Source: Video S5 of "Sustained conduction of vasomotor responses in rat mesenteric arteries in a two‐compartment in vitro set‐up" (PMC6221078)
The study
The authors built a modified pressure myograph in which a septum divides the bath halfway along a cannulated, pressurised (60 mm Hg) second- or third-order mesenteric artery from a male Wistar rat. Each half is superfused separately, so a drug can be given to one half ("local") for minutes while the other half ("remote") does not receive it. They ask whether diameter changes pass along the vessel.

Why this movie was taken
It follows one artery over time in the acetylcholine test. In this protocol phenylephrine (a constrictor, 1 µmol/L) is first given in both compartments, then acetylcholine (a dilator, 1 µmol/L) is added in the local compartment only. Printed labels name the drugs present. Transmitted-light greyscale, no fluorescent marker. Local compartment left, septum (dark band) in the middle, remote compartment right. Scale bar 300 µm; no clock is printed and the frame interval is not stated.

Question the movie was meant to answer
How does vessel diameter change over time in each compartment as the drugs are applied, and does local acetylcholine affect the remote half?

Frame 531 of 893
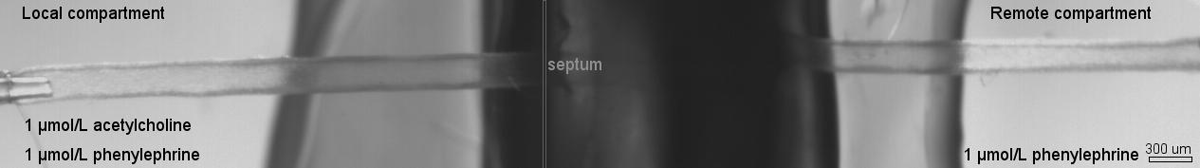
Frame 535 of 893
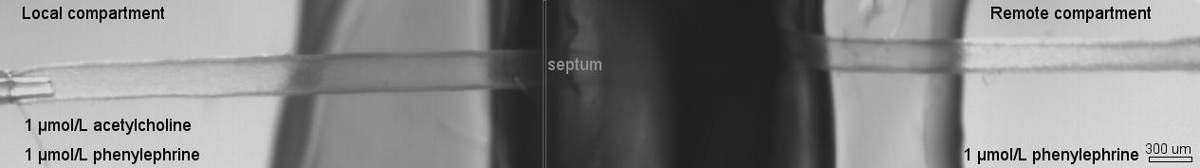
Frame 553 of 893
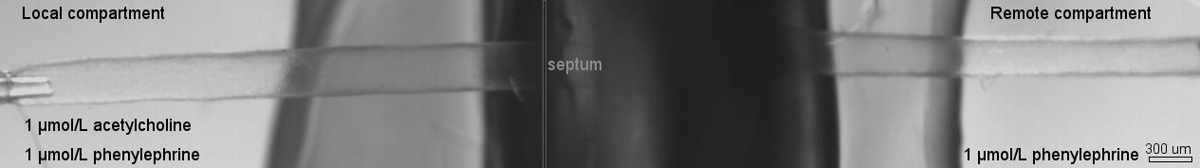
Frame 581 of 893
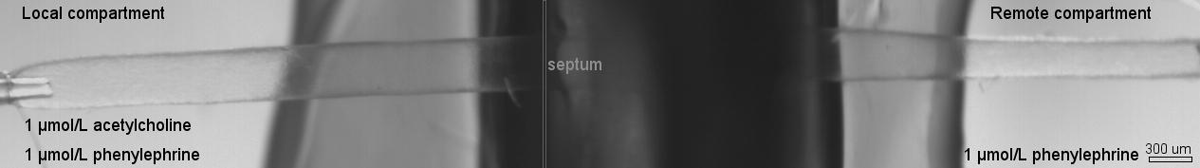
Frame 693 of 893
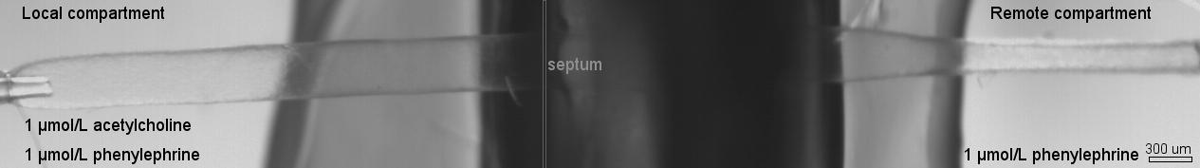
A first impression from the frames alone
Near and far remote muscle move in opposite directions: the far stretch is already reconstricting while the septum edge still widens. Seen: after about frame 563 the far stretch falls from about 295 to 275 µm by frame 581, while the septum edge rises from about 315 to 380 µm and stays open, even slightly wider, until about frame 690. Peak time therefore gets later toward the source. A simple fading of one source, spread passively along the wall, should make all sites peak at nearly the same time unless muscle kinetics differ. Inference: the reach of the signal may be shrinking (a shorter electrical length constant) rather than only its strength falling. Opening of endothelial calcium-activated potassium channels is known to leak charge and can shorten conduction, and gap-junction closure would do the same. Slow mechanical relaxation near the septum, with saturation, is a simpler alternative.

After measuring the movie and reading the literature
Far artery recloses while near part still opens
In the one rat artery filmed, giving a dilating drug to one half first opened the whole visible untreated half, but the far end began closing after roughly 20 seconds while the part beside the divider kept opening for about 45 seconds more; the paper's own supplementary figure already plots this, and a fading signal acting on slow muscle that stops widening near its limit can produce the opposite directions.

What cannot be tested comes first: no voltage, calcium, blocker or second acetylcholine movie exists here, so the cause is untested. This is one response in one vessel; 0 of 4 other movies apply acetylcholine.

The artery is constricted by phenylephrine on both sides of a septum, then acetylcholine reaches the left half only. The untreated half also opens, and its near and far parts later move in opposite directions. The stretch 2 mm beyond the septum edge peaks at frame 561 (257 µm) and falls to 184 µm by frame 641. The septum edge climbs from 301 to 362 µm, peaks at frame 637 and closes after about frame 700; peak order runs from far to near at 10 of 10 sites. Between frames 565 and 637 the near wall gains about 42 µm and the far wall loses about 70 µm. No artefact found could produce this.

The first reader argued that a fading source spread passively should peak everywhere at once, so the reach may be shrinking. That holds only if muscle is instantaneous or cannot saturate; such models peak together and fit badly. With slow, saturating muscle, a fixed reach and one fading source give the opposite movements at 6.2 µm error. With time constants measured outside the model they still do, in 4 of 4 fits. Opposite movement is therefore not evidence of shrinking reach.

Some measurements count against this simple account. The 6.2 µm fit needs an implausible overshoot and a recontraction constant of 95 frames, against 42-51 seen at most far sites. Measured kinetics raise its error to 9-13 µm, and mid sites then close too fast. A brief far-reaching plus a sustained short-reaching signal fits at 4.5-4.7 µm, with about twice the parameters. Steadily shrinking reach alone fits at 8.4 µm. For a fading source, the late boundary retreats at nearly constant width. Diameter alone cannot decide. Sluggish mechanics at the septum are unlikely, as is leak.

The paper plots this. Figure S3 shows the 2223 µm site widening late while the 3152 and 4273 µm sites open briefly and close. The text does not comment, calls the response sustained, and fits length constants to three points. What is new is only the peak-time gradient and the model comparison. The observation is real but already plotted; a change in the shape of the signal is possible and unproven.

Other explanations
1. Two signals, a brief far-reaching one plus a sustained short-reaching one. Lowest error, 4.5-4.7 µm, including with imposed kinetics, but about twice the parameters and no pharmacology. About 25%.
2. Shrinking electrical reach. Fixed source with rising steepness fits at 8.4 µm and gives opposite movements. For: profile nearly flat at frame 561, then steep. Against: worse than the fading source at 6.2 µm; when reach and source are both free with imposed kinetics the error is 8-10 µm and the reach series oscillates instead of falling steadily. Diameter alone confounds source and reach. About 10-15%.
3. Sluggish mechanics near the septum. Against: under phenylephrine the septum edge constricts at least as fast as the far end (half time at frame 95 versus 125-129), and it dilates first. About 5%.
4. Acetylcholine leak or a stagnant pocket. Paper: 0.023% leakage, remote fluid level higher. Far sites peak first, the reverse of slow spread from a leak. A residual contribution to the sustained near part is not excluded. About 5-10%.
5. Tracking, drift or septum shadow. Excluded as the cause by overlays, the wall spot and Figure S3.

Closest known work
PMC6221078 (source, opened): nearest. Same experiment, and by its mounting image the same vessel; Figure S3 plots the same time courses. Left as new: only the column-by-column peak-time gradient and the model comparison.
PMC12162255 (opened): brief acetylcholine on mouse cremaster arterioles in vivo; conducted dilation decays little with distance (11 mm), NO-donor dilation within 0.2-0.4 mm. Same: far- and short-reaching dilation are distinguishable. Differs: pulses under a second, no opposite movement.
PMC8861442 (review, passages read): endothelial hyperpolarization through IKCa/SKCa spreads over millimetres; no time-dependent reach in those passages.
PMC5906692 (abstract opening only): conducted dilation in mouse mesenteric arteries.
Work on SKCa/IKCa opening shortening conduction along endothelial tubes is recalled from memory; searches did not return it, so it is a lead, not a test.

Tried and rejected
Instantaneous muscle, unsaturated cable, and constant source with constant reach: rejected as fits. Unconstrained source-plus-reach fit: parameters oscillate and are not identifiable. Boundary width as a test of fixed versus shrinking reach: nearly constant from 681, but narrowing at 601-681 (1.13 to 0.53 mm) is confounded by muscle lag. Imposing kinetics measured outside the model: opposite movements survive, but the fixed-reach error rises from 6.2 to 9-13 µm, which counts against that model being complete. The same-vessel phenylephrine movie has a noisy quick trace and no acetylcholine, so it was not used as evidence. No cross-validation or penalised model comparison was run.

